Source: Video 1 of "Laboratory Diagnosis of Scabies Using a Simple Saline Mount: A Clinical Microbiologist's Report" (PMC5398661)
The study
A clinical microbiologist examines skin scrapings from a patient with widespread hyperpigmented, scaly lesions. The sample came with a provisional diagnosis of scabies (infestation by the mite Sarcoptes scabiei) and a request to rule out fungal infection. Scrapings were examined in 10% potassium hydroxide (KOH) and, separately, in normal saline.

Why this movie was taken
It shows the saline preparation. Scrapings were kept in normal saline in a test-tube for about an hour, then a drop was put on a slide under a coverslip and viewed with a compound light microscope. No stain or fluorescent marker is described, so colours do not report any specific molecule. Single panel. The 10X and 40X objectives were used, but which one applies to this file is not stated. Frame interval, real duration and scale are not given, and there is no printed clock or scale bar. Many frames are duplicates, and the tissue sits at a different position in the first and last frames.

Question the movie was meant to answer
What can be seen in untreated-by-KOH skin scrapings in saline, and does anything in or around the skin pieces change or move over time?

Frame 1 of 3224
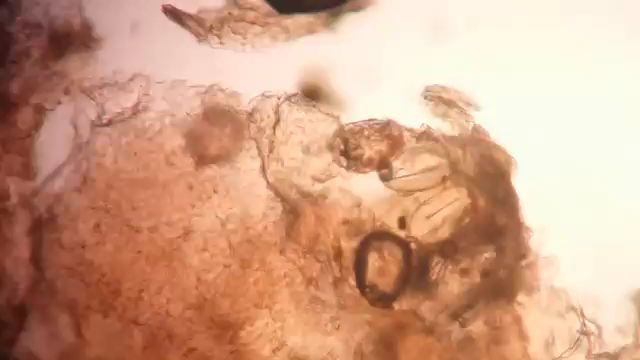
The system is a shed piece of the skin's outer barrier, plus whatever may be living in it. Dead, flattened, keratin-filled corneocytes normally overlap and flake away as living cells below replace them; here they still cling together in a thick, scaly sheet with frayed margins. The scale's dark tone may partly reflect melanin or sheer thickness, as nothing is stained.

In scabies generally, the female *Sarcoptes* tunnels through this dead layer, leaving eggs and faecal pellets (scybala) behind her, and larvae hatch after a few days. KOH clears keratin but can kill mites, whereas saline leaves the scale opaque but can keep them alive, so the experiment can test for movement by the animal itself, as distinct from drifting fluid or a shifted slide.

At the free edge of the sheet, two pale, thin-walled ovals with lengthwise lines lie side by side in darker material. They are probably emptied or split mite eggshells in a burrow remnant, though folded keratin remains possible. Two rounded bodies, each nearly as big as an oval, lie near them: one, mottled inside, against the upper oval's tip, and one alone on the sheet beyond a keratin fold. Scybala are small and usually lie in piles (PMC10801366), so these look too big for single pellets and could be mites, mite parts, an unhatched egg or debris. The thick dark ring is more likely a trapped air bubble. I cannot identify legs or fungal hyphae, and one frame cannot establish whether anything is alive.

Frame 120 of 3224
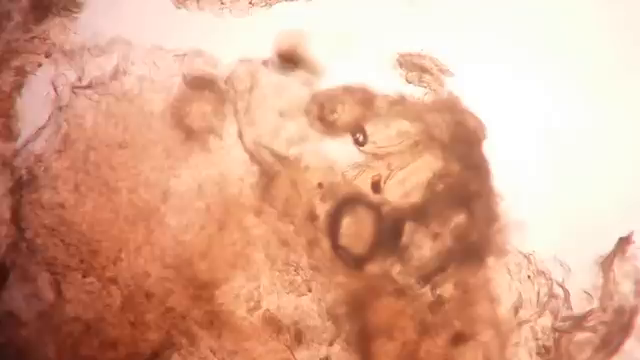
The first independent movement comes from the rounded body lying alone on the sheet beside a keratin fold, so it may be a small live mite. The slide carries the corneocyte sheet, both pale ovals, the dark ring and the loose flake together, but this body closes on the fold by about 0.3 of its own width, mostly after the main change of focus is over, then gives a little back. Blunt projections open along its far side, as short legs would, though none is resolved. Steady flow or a nudged slide would not pick out one body among still neighbours; a loosely attached flake rocking in saline remains possible.

The focus also moves to another depth, showing that the shed sheet is many cell layers thick. The ovals' lengthwise lines fade or sharpen with depth, so they are probably creases or splits in a thin wall. Neither oval shows a recognisable embryo or legs, which fits empty eggshells but does not exclude folded keratin. Finely creased, translucent flaps come into view beside the lower oval, possibly more shell membrane or loosened corneocytes. The small body at the upper oval's tip now has a dark rim and bright centre, suggesting a tiny bubble or droplet rather than a scybalum.

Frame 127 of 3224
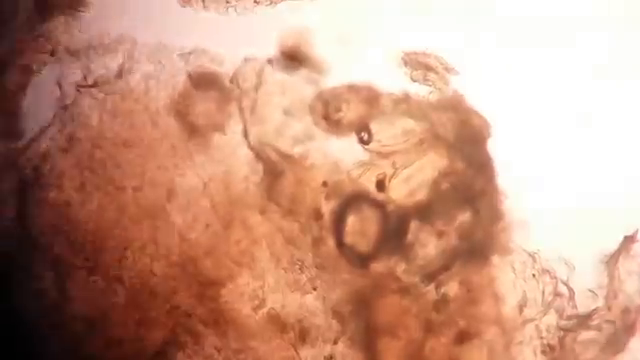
The skin scale did not visibly change over these seven frames, and nothing in it moved independently. The two pale ovals, the small bodies beside them, the ringed, probable air bubble and the frayed corneocytes all shift slightly in the same direction and keep their spacing. A crawling mite, or a larva pushing out of a shell, would have moved relative to the keratin around it.

The thick part of the sheet darkens along one side, but the shadow also covers the clear saline there, so it reflects uneven lighting or camera alignment rather than a change in melanin or an animal passing beneath.

The ovals keep their outlines and creased walls and still show no embryo or legs, so emptied eggshells remain the likelier reading, with folded keratin possible. So short a stillness says little about whether live mites are present, because one could be resting or hidden in the opaque scale.

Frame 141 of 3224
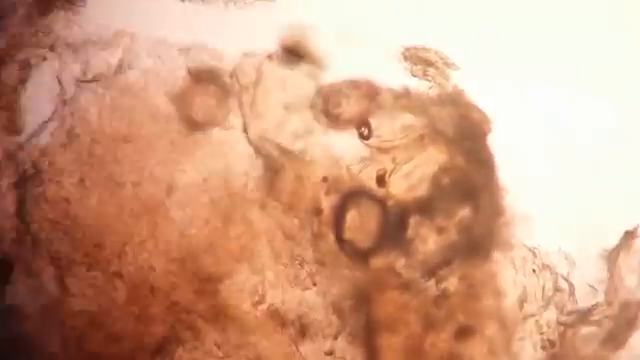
The shed scale stays passive over this interval, and the suspected mite pauses on it. The rounded body keeps its distance from the keratin fold to within a few percent of its width, while the two pale ovals, the dark ring and the frayed corneocytes drift together by a small amount, as a nudged slide would carry them. A small pointed projection stands out on the body's side away from the fold late in the interval, and another at its lower edge. These could be leg tips, but torn keratin would look similar. Its pale centre and dark rim were already present and do not by themselves tell an animal from a hollow fragment.

The shadow deepens and then lifts, and the keratin it hid reappears unchanged. This supports uneven lighting and shows that the scale's depth of tone is a poor guide to melanin here. The uncovered area holds a pale gap with creased edges, probably a tear or a separation between corneocyte layers; nothing marks it as a mite burrow.

The ovals show no shell movement and still look empty, so eggshells remain probable but unproven.

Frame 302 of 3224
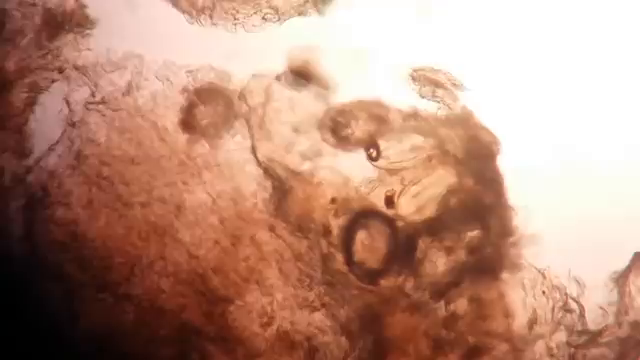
The suspected mite moves again, by a smaller step. The slide carries the sheet, both pale ovals, the dark ring and the loose flake together, but the rounded body first edges away from the neighbouring keratin fold by about 0.15 of its width, then comes back close to it, ending slightly farther toward the free edge. Midway, its lower outline shows short, stubby projections that could be legs, though their number and joints are not resolved.

Local flow could rock a loose particle, but nearby pieces keep their places. Refocusing shifts fixed pieces by up to about a tenth of this body's width, so it could account for part of so small an excursion. Slow, short-range stepping on short legs would fit *Sarcoptes* surviving in saline. Its stage is uncertain; a body about as big as the ovals would suit a larva or nymph.

The ovals do not move, still consistent with empty eggshells.

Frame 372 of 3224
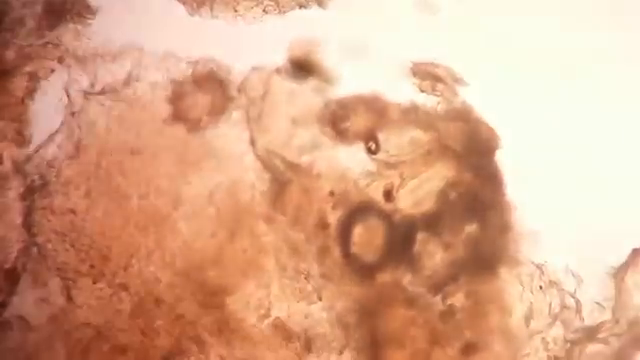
The rounded body, the suspected mite, moves a short way on its own again, now away from the keratin fold and slightly toward the sheet's free margin. The ovals, dark ring and loose flake shift together with the slide, while this body gradually widens its gap from the fold, by a fraction of its own width. Its outline becomes scalloped, with blunt projections, which could be short legs flexing, though I cannot count them or see joints.

This further excursion strengthens the live-mite reading: saline has probably left its muscles working, whereas KOH could have killed it. Slow, small displacements would suit an animal whose stubby legs are gripping scale. Local flow is less likely because neighbouring pieces do not follow, but refocusing during this interval could exaggerate the outline change.

The ovals stay still and show no hatching. As the shadow lifts, another pale gap appears between corneocyte layers, previously hidden rather than newly formed.

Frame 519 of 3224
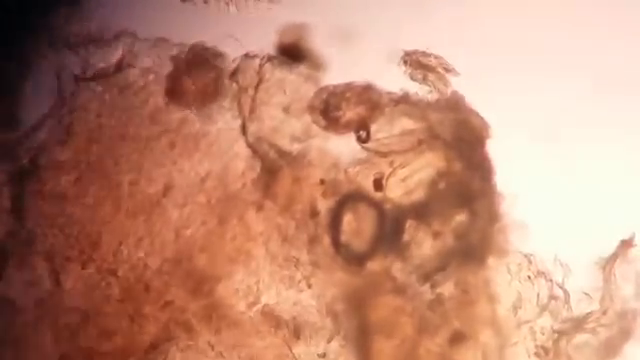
The suspected mite makes another short excursion along the scale, mostly toward the free margin, then partly reverses. Measured against the upper oval and its droplet, the body creeps outward by about 0.2 of its own width through most of the interval, then comes back by roughly half of that and closer to the keratin fold. The ovals, dark ring and loose flake keep their spacing, so fluid flow is an unlikely cause. Its margin also changes from scalloped to pointed and notched, as stubby legs or a shifting body edge would do, although no leg is resolved and refocusing contributes to the change. Near the end, a hair-fine curved line shows in the saline just beyond its outer side, perhaps a long bristle of the animal with only part of its length in focus. Back-and-forth stepping with little net progress would suit a mite struggling for grip in saline, but that is a guess.

Sharper focus shows that the mass at the upper oval's tip is rounded and granular. It stays fixed to the oval, so it could be mite remains, an unhatched egg or a resting animal. Neither oval opens or moves, and the growing shadow is only lighting.

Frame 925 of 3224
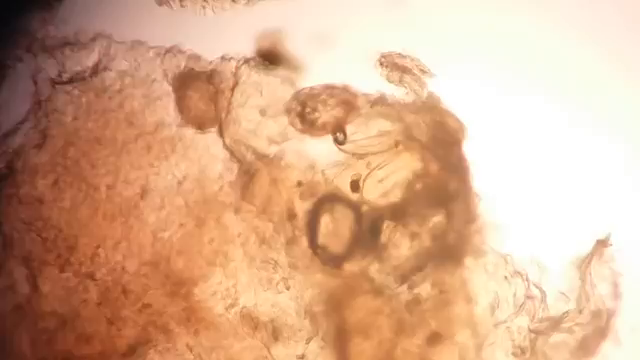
The suspected mite makes its largest displacement so far, approaching the keratin fold twice. Measured against the upper oval's droplet, the body first shifts inward from the free margin, then moves across to touch the fold, backs away by about a quarter of its width, and finally closes the gap again in a quick step late in the interval, ending against the fold. The net shift is roughly half its own width, while the fold, ovals, dark ring and loose flake keep their spacing.

Its outline changes from scalloped to squarish and then to pointed corners, and between the two approaches a thin tapering projection stands out on its side away from the fold, as a leg with a bristle might. A hair-fine line also shows in the saline beyond its outer side, at more than one place. No joint is resolved and refocusing contributes to the outline, but it moves fixed pieces by no more than about a tenth of this body's width, far less than this shift. Pauses, reversals and advance favour muscle-driven stepping over steady flow, though a loosely tethered particle rocked locally is not excluded.

The granular mass at the upper oval looks sharper but stays fixed, so it still shows no sign of life. Neither oval hatches. The brighter, paler scale reflects lighting, not pigment loss.

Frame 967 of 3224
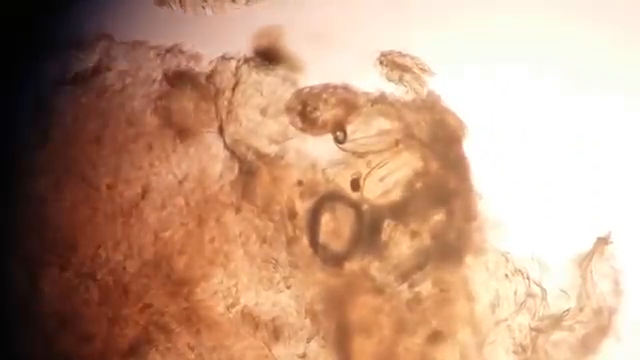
The suspected mite steps back from the keratin fold. Measured against the upper oval's droplet, the body holds its place at first, then withdraws by nearly a quarter of its own width in one quick move midway and pauses. The ovals and the corneocyte sheet beside it stay about as sharp throughout, and the fold, ovals, dark ring and even the blurred clump on the sheet's margin keep their spacing, so a change of focus does not explain the shift. Muscle-driven stepping is the best reading, though a loosely tethered particle is not excluded.

As it withdraws, the body loses its square corners and becomes rounder, with a paler centre, a dark cap toward the free margin, and small blunt points on the side away from the fold. An animal turning and spreading its legs would change in this way, but no leg is resolved.

The granular mass and both ovals stay fixed, with no hatching. The deepening shadow covers saline and scale alike, so it does not report melanin.

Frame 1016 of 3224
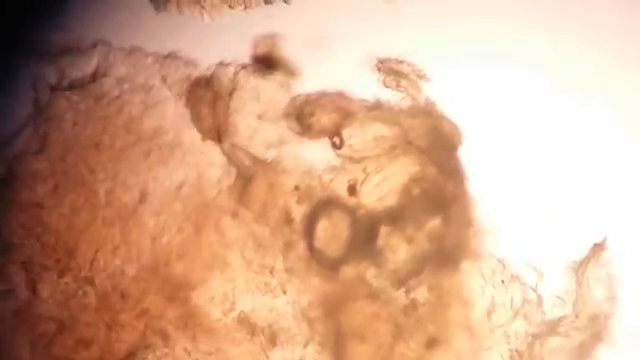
The suspected mite moves back to the keratin fold and then deeper against it, until its body partly overlaps the fold. The body first crosses about a third of its own width toward the fold while the ovals and nearby corneocytes stay similarly sharp, holds nearly still against it, then shifts farther late in the interval. Its total travel is close to half its width, while the small pits in the nearby corneocytes hardly move. It ends narrower and tapered, as an animal turning or wedging itself under a flap would look.

Focus drifts only toward the end, when the neighbouring fold blurs, so just the last part of the shift could be partly optical. Step, pause and step again suit muscle-driven movement, and pushing into keratin would suit a burrowing mite, but no leg is resolved and a loosely tethered flake could also swing.

The granular mass and ovals soften together with focus, without hatching or separate movement. The retreating shadow exposes unchanged sheet margin.

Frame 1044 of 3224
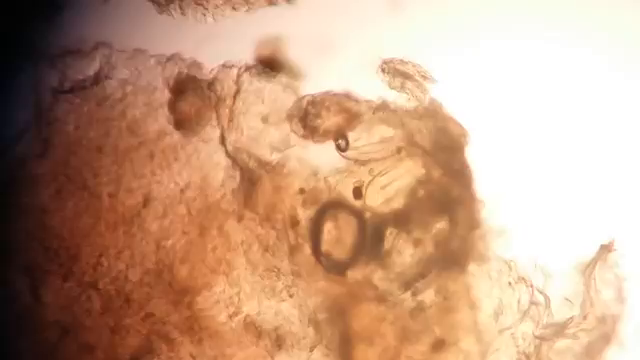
The suspected mite backs out of the keratin fold and moves across the open scale, reversing its previous advance. Measured against the upper oval's droplet, the body withdraws by about 0.4 of its own width, in two quick parts with a brief pause between. Focus changes here too, blurring the fold and ovals and then sharpening them, but fixed pieces at several depths shift by less than a tenth of this body's width, so refocusing can explain only a small part. Muscle-driven walking is the more convincing reading, although no legs are resolved and a tethered particle swinging back is still possible.

The uncovered fold is a thin, continuous line with no visible breach, so the body probably just overlapped the flap; my suggestion of pushing into keratin needs softening. Its shape changes from tapered to compact and rounded with a scalloped edge, as turning would do, though refocusing contributes.

The return of focus gives the granular mass a distinct rounded border and mottled interior, which could fit a mite body, an unhatched egg or clumped debris. It stays fixed to the upper oval, and neither oval hatches.

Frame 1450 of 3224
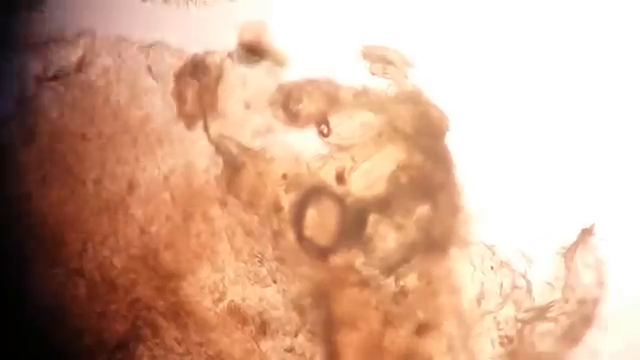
The suspected mite goes back and forth over the keratin fold and ends straddling it. Against the upper oval's droplet, the body first edges away, returns to the fold, crosses partly over it in a quick step, withdraws again with a shift toward the free margin, and comes back once more to rest across the fold. It ranges over about 0.65 of its own width and ends nearly half a width nearer. Focus changes widely in this interval, yet the fold, the granular mass, the loose flake and the clump on the sheet's margin, which lie at different depths, shift by no more than about a tenth of this body's width. Refocusing therefore cannot produce these excursions, and repeated reversals on one patch of scale suit an animal walking more than flow.

The body now has a pale centre and dark sides, and its lower corner runs into the fold's line, where it overlaps it. An attached keratin flap would not change its distance from the fold in this way. A hair-fine line shows in the saline just beyond its outer end, possibly a bristle; no legs are resolved.

The granular mass loses and regains its mottling with focus, and at its sharpest shows a convoluted interior inside a smooth outline. It stays fixed to the upper oval. Neither oval hatches.

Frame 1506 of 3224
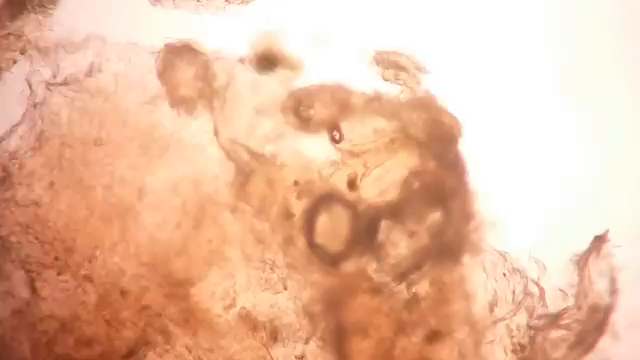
The suspected mite withdraws from the keratin fold again along a bent path. Measured against the upper oval's droplet, the body first slides sideways off the fold, then turns toward the sheet's free margin, and finally holds nearly still. It travels a little more than half its width and ends with its top at the margin. The ovals stay about equally soft throughout and the fold and flake keep their places, so a change of focus does not account for the move; a curved path followed by a pause fits an animal stepping and turning.

The body goes from narrow and angular to broad and scalloped. Several tapered points open along its lower edge, and a longer one reaches out on the side away from the fold. They are probably legs or leg bristles, although no joints show. The fold reappears as a continuous line, so the body is not a curled flap growing from it; a tethered flake could still swing.

Both ovals and the granular mass stay fixed, without hatching. The lifting shadow merely uncovers another frayed corneocyte margin.

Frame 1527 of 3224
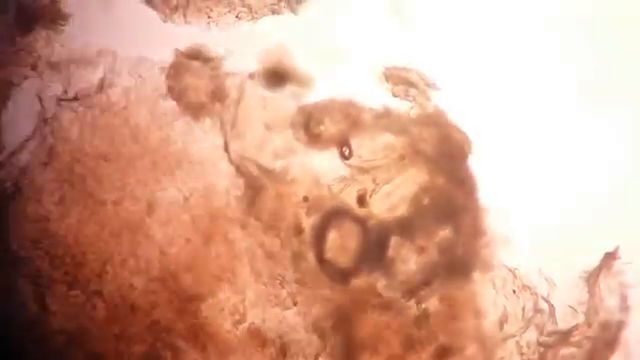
The suspected mite probably steps outward again, continuing the turn toward the sheet's free margin described in the last note. Measured against the upper oval's droplet, the body holds its place at first while the slide carries everything along together. Late in the interval it shifts outward by roughly a sixth of its own width in one quick move, then pauses. The fold, ovals, dark ring and loose flake keep their spacing, so flow is an unlikely cause.

Its outline becomes rougher, and a dark cap with a pointed projection at each corner appears on the side facing the margin. This could be the legs or the front of the body drawn together as it pulls forward, but no joint is resolved. The droplet and ovals change little in sharpness here, which favours real movement, though a tethered flake could still contribute.

The ovals and granular mass stay fixed, without hatching. The spreading shadow covers unchanged corneocytes.

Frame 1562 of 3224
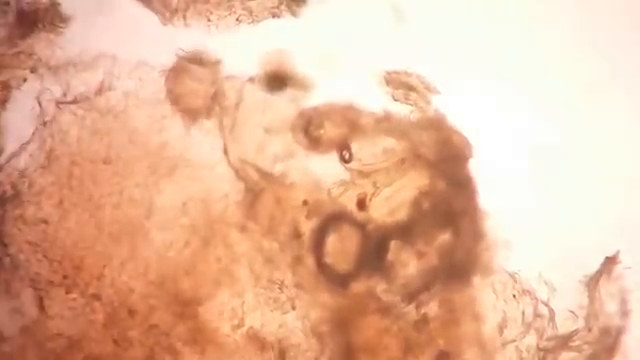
The suspected mite pauses in place but appears to move its appendages. Measured against the upper oval's droplet, the body holds its distance to within a few percent of its width. On the dark cap facing the free margin, fine curved hairs come and go: one lengthens well out into the saline and then shortens again, and the pointed projection at the cap's corner shortens. The ovals and the sheet keep the same sharpness, so these are more likely bristles or leg tips being waved than torn keratin passing through focus. *Sarcoptes* carries both spines and long bristles (PMC10801366). No jointed leg is resolved, so identification stays open.

Pausing while the legs work would suit an animal gripping or feeling its way at an edge, but that is a guess.

The ovals and granular mass keep their places, with no hatching. As the shadow lifts, the thick scale pales along with the saline beside it, and its corneocyte creases are unchanged, so no pigment has been lost.

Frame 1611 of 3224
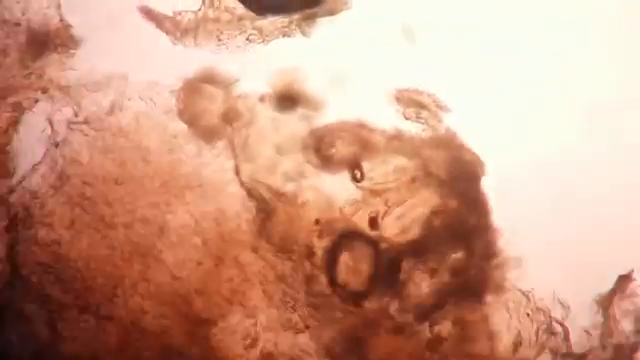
The suspected mite keeps to its place on the scale while hair-fine lines sweep through the saline around its outer end. Measured against the upper oval's droplet, the body shifts by only a few percent of its width, so the pause continues. Early on, a fine hair lies out on one side of its outer end; soon another stands out on the opposite side and changes place several times. Only short stretches are in focus at once, but hairs that move beside a still body are best read as long bristles on working legs.

A small dark knob on the body's lower side sits on the rounded tip of the keratin fold and keeps its place there. It is probably a bead or thickening in that keratin, overlapped by the body, rather than a leg or mouthparts. The fringe on the outer cap softens late.

As the slide moves, a dark, smooth-edged body returns to view on the neighbouring skin fragment. It travels with that fragment. Its even, curved margin suggests a trapped air bubble, though an opaque mite partly out of view is possible.

The ovals and granular mass stay fixed, without hatching. The shadow returns abruptly, and the corneocyte texture beneath it is unchanged.

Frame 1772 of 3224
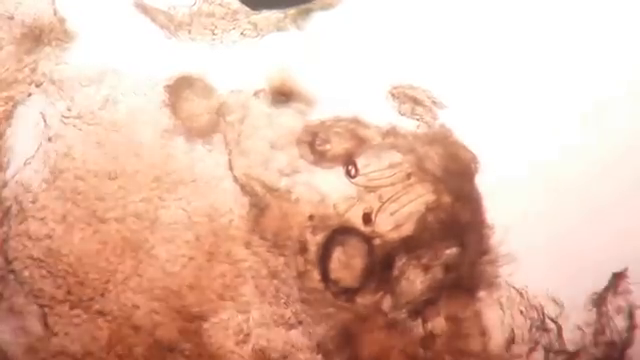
The suspected mite turns on the spot and backs a little farther from the keratin fold. Measured against the upper oval's droplet, the body moves about 0.15 of its width away in an early step and then stays there. In the same step the dark cap facing the margin disappears and the body becomes rounder and then lopsided, with its darker part on the side away from the fold and fine projections along its lower edge and far side. Refocusing sharpens the ovals and could exaggerate the shift, but a sudden rearrangement that then persists suits an animal that has turned. The knob beside the fold stays with the fold and pales as the body draws off, so it is probably a bead in the keratin.

The ovals now show several crisp, nearly parallel creases in a clear interior, with no embryo or legs. This strengthens the reading of collapsed, emptied eggshells, although pleated keratin could still look similar. The granular mass gains a small bright spot inside but stays fixed to the upper oval.

As the shadow lifts, the thick sheet shows the pitted, overlapping relief of corneocytes. No branching fungal filaments are visible among them, but without KOH the opaque depth could hide some.

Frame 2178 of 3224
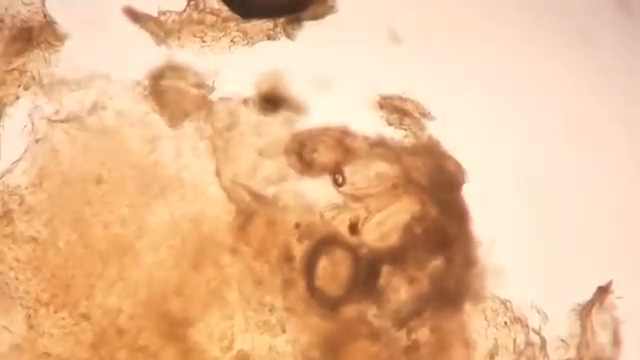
The suspected mite moves and turns again, this time mostly at a steady focal level. Focus changes first, blurring the creases in the ovals while the body hardly shifts. With the ovals then staying similarly soft, the body edges away from the keratin fold by up to a quarter of its width, pauses, steps toward the free margin by roughly a third, and finally swings partly back to touch the fold. It ends about a third of a width farther out, while the droplet, loose flake and neighbouring fragment keep their spacing.

Its outline goes from round to angular, with points at several corners and fine hairs beside them, then to a flattened body with stubby projections opening on the side toward the fold, and finally to a wedge crossed by a pale line. These projections are probably legs seen as the body rolls, although joints and number are unresolved. Muscle-driven movement in saline is the best reading; a tethered flake could still twist, but would not be expected to open and close projections.

The granular mass stays fixed, and neither oval hatches.

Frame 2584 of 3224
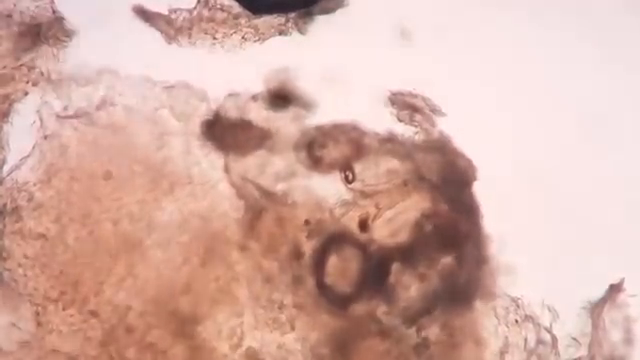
The suspected mite leaves its long-held place and crosses the keratin fold, the clearest relocation so far. It first swings outward off the sheet's edge and back, early and again later, each time opening stubby projections on the side toward the fold that are best read as legs. Between these swings a long curved hair appears at its outer end and stands out in the saline. The body then narrows and moves inward past the fold toward the granular mass, with the hair trailing behind it. Measured against the upper oval's droplet, it travels about its own width, mostly late, while the droplet and ovals stay similarly sharp, so refocusing cannot explain this.

The vacated scale is intact, frayed corneocyte margin with no visible tether, which argues against a tethered flake. Attached scale would not follow a current, so its stillness alone cannot exclude flow; but drift does not explain projections that open and close, or pauses and reversals. Walking by a live mite is the best explanation, and a hair trailing from the rear would fit the long bristles of *Sarcoptes* hind legs.

The body turns from broad and pale to spindle-shaped and dark, probably as it rolls to present a thicker profile. Both ovals and the granular mass stay fixed, without hatching.

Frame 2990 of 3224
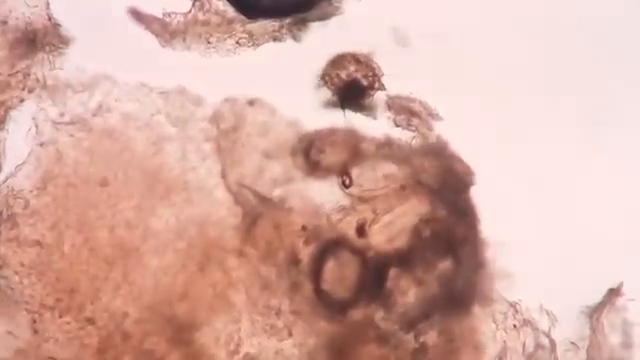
The mite now shows itself beyond reasonable doubt: it walks to the sheet's edge, pulls a dark clump off the margin, works its legs in full view and then leaves the scale. With its narrow end leading and a long hair trailing, it advances until its front overlaps the granular mass. As it reaches the margin, the blurred clump that has lain fixed there lifts off and stays attached, probably debris snagged on legs or bristles.

The body then tips on its side, and at least three bent, tapering legs open along one face, two of them ending in long hairs. They fold and extend again while the body's outline hardly shifts, so muscles, not flow, must drive them. A rounded knob at the front may be the mouthparts.

It next lets go of the sheet and rolls through open saline toward the loose flake, turning a domed, ridged, spiny back to view; the clump, carried round, shows the rotation, and flow may help. *Sarcoptes* generally has such a ridged, scaly, spined back (PMC10909795). At about 0.9 of an oval's length it is too small for an adult female, if the ovals are eggshells: adult females reach 0.30–0.45 mm, against 0.10–0.15 mm for eggs (PMC10909795). A larva, nymph or male would fit better.

The vacated corneocyte lobe is intact with no tether. The ovals and granular mass stay fixed, without hatching.

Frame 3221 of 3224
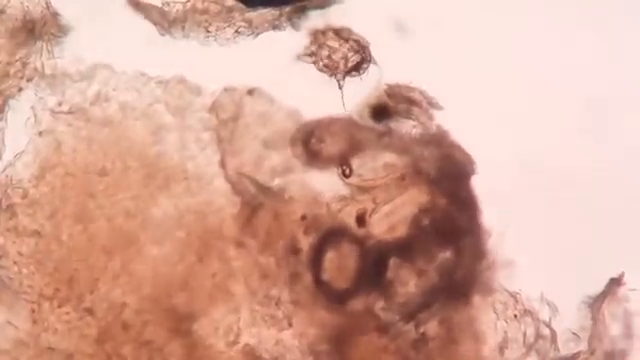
The mite, free of the scale, turns in open saline, parts from the clump it was carrying and keeps moving its legs. The body first moves sideways by most of its own width as the clump comes away, then regains most of that distance, ending slightly farther from the granular mass than it began. The clump comes to rest beside the loose flake, confirming debris rather than a body part.

Conical stubs project around the disc, and two of them are drawn out into long hairs. One hair curves across to the clump, so the faint line between them is probably this bristle, still touching or snagged. The other stub swings through some 30–40° one way and later back again, while the first turns much less or the opposite way, and stubs on the far side extend and withdraw. Rigid rotation of the whole body would carry all of them together, so these are independent leg strokes and the animal is alive. In *Sarcoptes* generally, some hind legs end in such bristles. The ridges and spines covering the disc suit its back, although a full leg count is not possible.

Free in saline, the legs gain little steady headway, and currents or the snagged hair may also move the body. The ovals and granular mass never move or hatch. The movie therefore shows a live mite in saline, while leaving fungus unexcluded.

